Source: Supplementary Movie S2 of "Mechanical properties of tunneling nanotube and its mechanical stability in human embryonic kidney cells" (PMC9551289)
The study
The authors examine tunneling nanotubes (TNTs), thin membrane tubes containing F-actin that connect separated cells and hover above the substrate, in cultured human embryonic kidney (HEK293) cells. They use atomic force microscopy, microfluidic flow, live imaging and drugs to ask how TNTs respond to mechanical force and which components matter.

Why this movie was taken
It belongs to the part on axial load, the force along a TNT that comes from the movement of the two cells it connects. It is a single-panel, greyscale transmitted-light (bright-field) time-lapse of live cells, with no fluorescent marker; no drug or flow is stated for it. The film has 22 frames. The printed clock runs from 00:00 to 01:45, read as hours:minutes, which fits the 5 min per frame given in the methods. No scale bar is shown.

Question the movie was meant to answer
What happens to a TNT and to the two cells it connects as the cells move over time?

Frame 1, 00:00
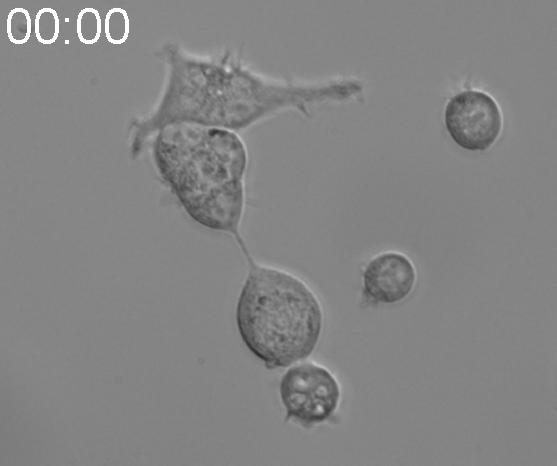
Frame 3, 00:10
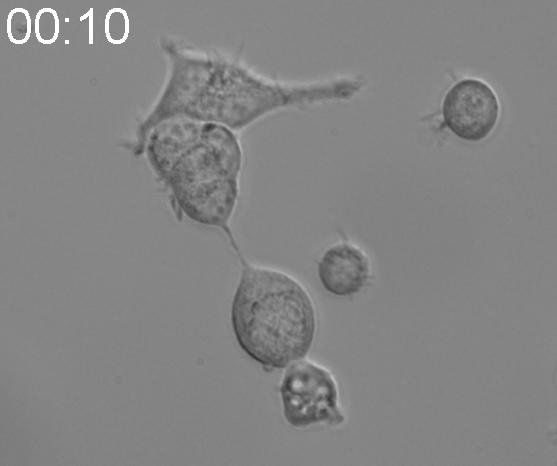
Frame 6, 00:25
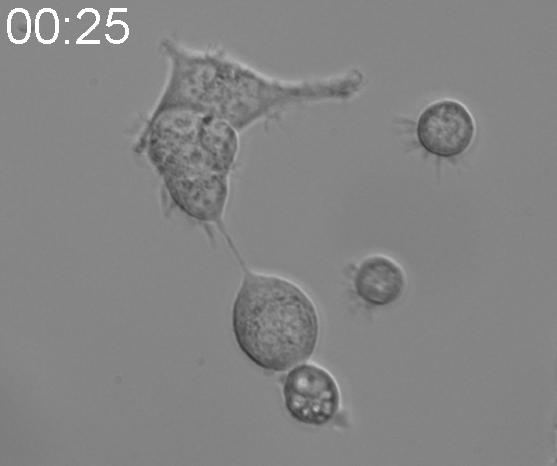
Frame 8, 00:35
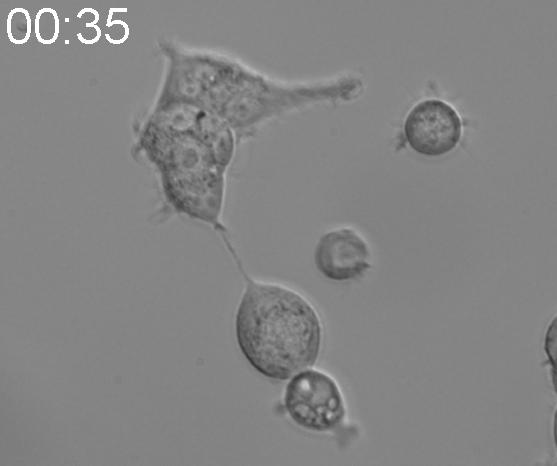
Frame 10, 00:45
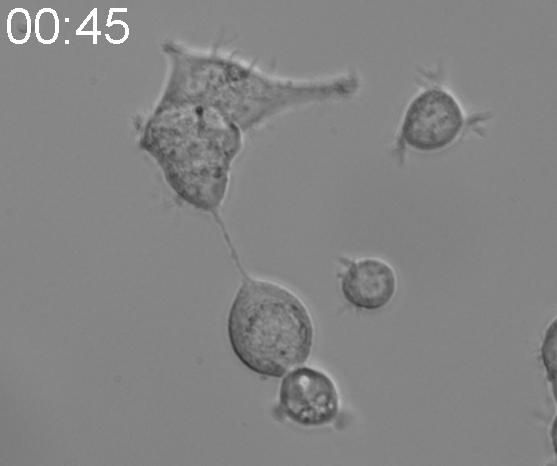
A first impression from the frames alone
One TNT lengthens about 2.5-fold in 105 min without breaking, sagging for long or losing either anchor. Seen: the free span grows from about half a cell diameter to well over one diameter, in steps, staying nearly straight and becoming faint, while neither anchor collapses into a long cone. Established: pure elastic stretch of an actin-filled tube to this strain is unlikely, whereas membrane tethers lengthen by drawing lipid from cell reservoirs. Inference: the tube is fed with membrane, and its actin core must slide, grow or become discontinuous to keep pace. The background asks about axial load but does not say that a tube tolerates this much extension.

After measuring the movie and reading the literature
A cell-to-cell nanotube more than doubles without breaking
In one filmed pair of kidney cells drifting apart for 105 minutes, the thin tube joining them grew about 2.2- to 2.4-fold while staying straight and attached, which is the slow, tolerated stretching that the source paper already describes.

A thin tube joins the pointed end of an upper cell cluster to a lower cell. The mechanism of its lengthening cannot be tested here: the film has no actin or membrane label. What can be measured is one tube in one movie.

As the upper cells draw back over 105 minutes, the tube lengthens from about 42 to 104 pixels. Averaging three frames at each end gives 2.38-fold (2.14-2.68 with generous anchor error). A second estimate, sharing the upper anchor, gives 2.16-fold; a looser automatic measure of about 3 is biased at short lengths. Both ends stay attached in 22 of 22 frames and the bow never exceeds 0.8 pixel. The observation stands, with corrections. Length rises in 16 of 21 intervals, most changes lying near anchor error, so 'in steps' is weak; the one jump coincides with loss of a ruffle at the upper anchor. Fading partly reverses late and partly follows focus, and width is below resolution.

One natural mark helps. A dark node lies at 0.397 +/- 0.022 of the length in frames 9-22. Searched freely, it is the strongest mark in 11 of 14 frames and second in the other 3; random shifting never matched its steadiness. Both sides lengthen, which excludes payout from one cell if the node is fixed in the tube, but not uniform stretching. Other marks kept no steady place, so a two-mark strain test failed. The node makes replacement after frame 9 unlikely and leaves a midbody possible.

The source paper supplies most of the answer. It cites this movie for force from cell dislodgement. Tubes lengthening at 0.35 um/min persist while those at 0.95 break, and F-actin moves at 0.26 um/min. Cytochalasin D slows F-actin flow and the elongation of stable tubes; cholesterol extraction does not significantly slow elongation. That favours actin growth over membrane supply as the limit. With plausible pixel sizes, not stated in the movie, this tube grows at about 0.10-0.21 um/min, within the tolerated range (inference). Falling cavin-1 with steady WGA signal is compatible with rising tension without loss of membrane.

The other movie shows about 9% lengthening in 25 minutes; a supplementary figure shows a tube that breaks. Elsewhere, tubes between migrating mesothelioma cells stretch, thin and break, and reviews describe dislodgement as a standard route.

The finding is real but ordinary: elongation is what the film was made to show. Only this tube's fold-change and the steady node are unreported there, from one tube and one mark. Several marks with actin and membrane labels would settle the mechanism.

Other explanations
1. Uniform stretching and thinning of a fixed tube (18%). For: proportional node position; contrast falls about 35%; the paper finds less cavin-1 in longer tubes, read as higher tension. Against: 2.4x strain of an actin bundle without sliding or growth is implausible (established knowledge); WGA membrane signal does not fall with length (Supplementary Figure S1B); even constant-volume thinning needs more membrane area (geometry).
2. Post-mitotic bridge with a midbody rather than a TNT (10%; about identity, may overlap). For: one persistent dark node. Against: no division filmed; authors call it dislodgement; node off-centre. No tubulin label here; the paper's HEK293 TNTs lack microtubules in Figure S3A, but those are other tubes.
3. Broken and replaced between frames (3%). Against: node persistence in 14 of 14 late frames and smooth length.
4. Hidden tube exposed as cell ends round up (5% as main cause, contributes to the frame 9-10 jump). Against: the upper pole retreats about 48 px over the film and the node recedes from both anchors.
5. Drift, focus or display (<2% for length; focus contributes to fading).
6. The node is moving cargo, not fixed (not excluded by one mark; its steady fraction in 14 of 14 late frames makes it less likely). If so, the one-ended exclusion falls.

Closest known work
Nearest: PMC9551289 (source, opened). Same movie and cells; slow elongation tolerated, F-actin growth rate-limiting, tension inferred to rise with length. Left as new: only the fold-change of this one tube and the node at a constant fraction.
PMC9030013 (opened): TNTs between migrating mesothelioma cells stretch as cells move apart, thin progressively and finally break. Same: migration-driven stretching. Differs: cell type, fibres, breakage.
PMC7956326 (review, opened): dislodgement model; average survival of a few to tens of minutes; passive formation possible.
PMC13237313 (review, opened): dislodgement as one of two formation modes.
PMC9806176 (opened): optical tweezers pull TNTs sideways; not axial elongation.
PMC10711657 (opened): TNTs formed by outward actin polymerization, with dislodgement deliberately excluded.

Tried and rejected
Path-tracing segmentation leaked into the smooth lower cone; its lengths were discarded. Side-halo length kept only as an upper limit. Width unmeasurable at the blur limit. Other dark marks in the lower half, at fractions 0.56-0.88, kept no steady place, so the two-mark strain test failed; they outshine the node in frames 15, 16 and 22. Node width along the tube too noisy to test stretching. Node position in frames 1-8 is looser (0.33-0.50) and was left out of the slope.

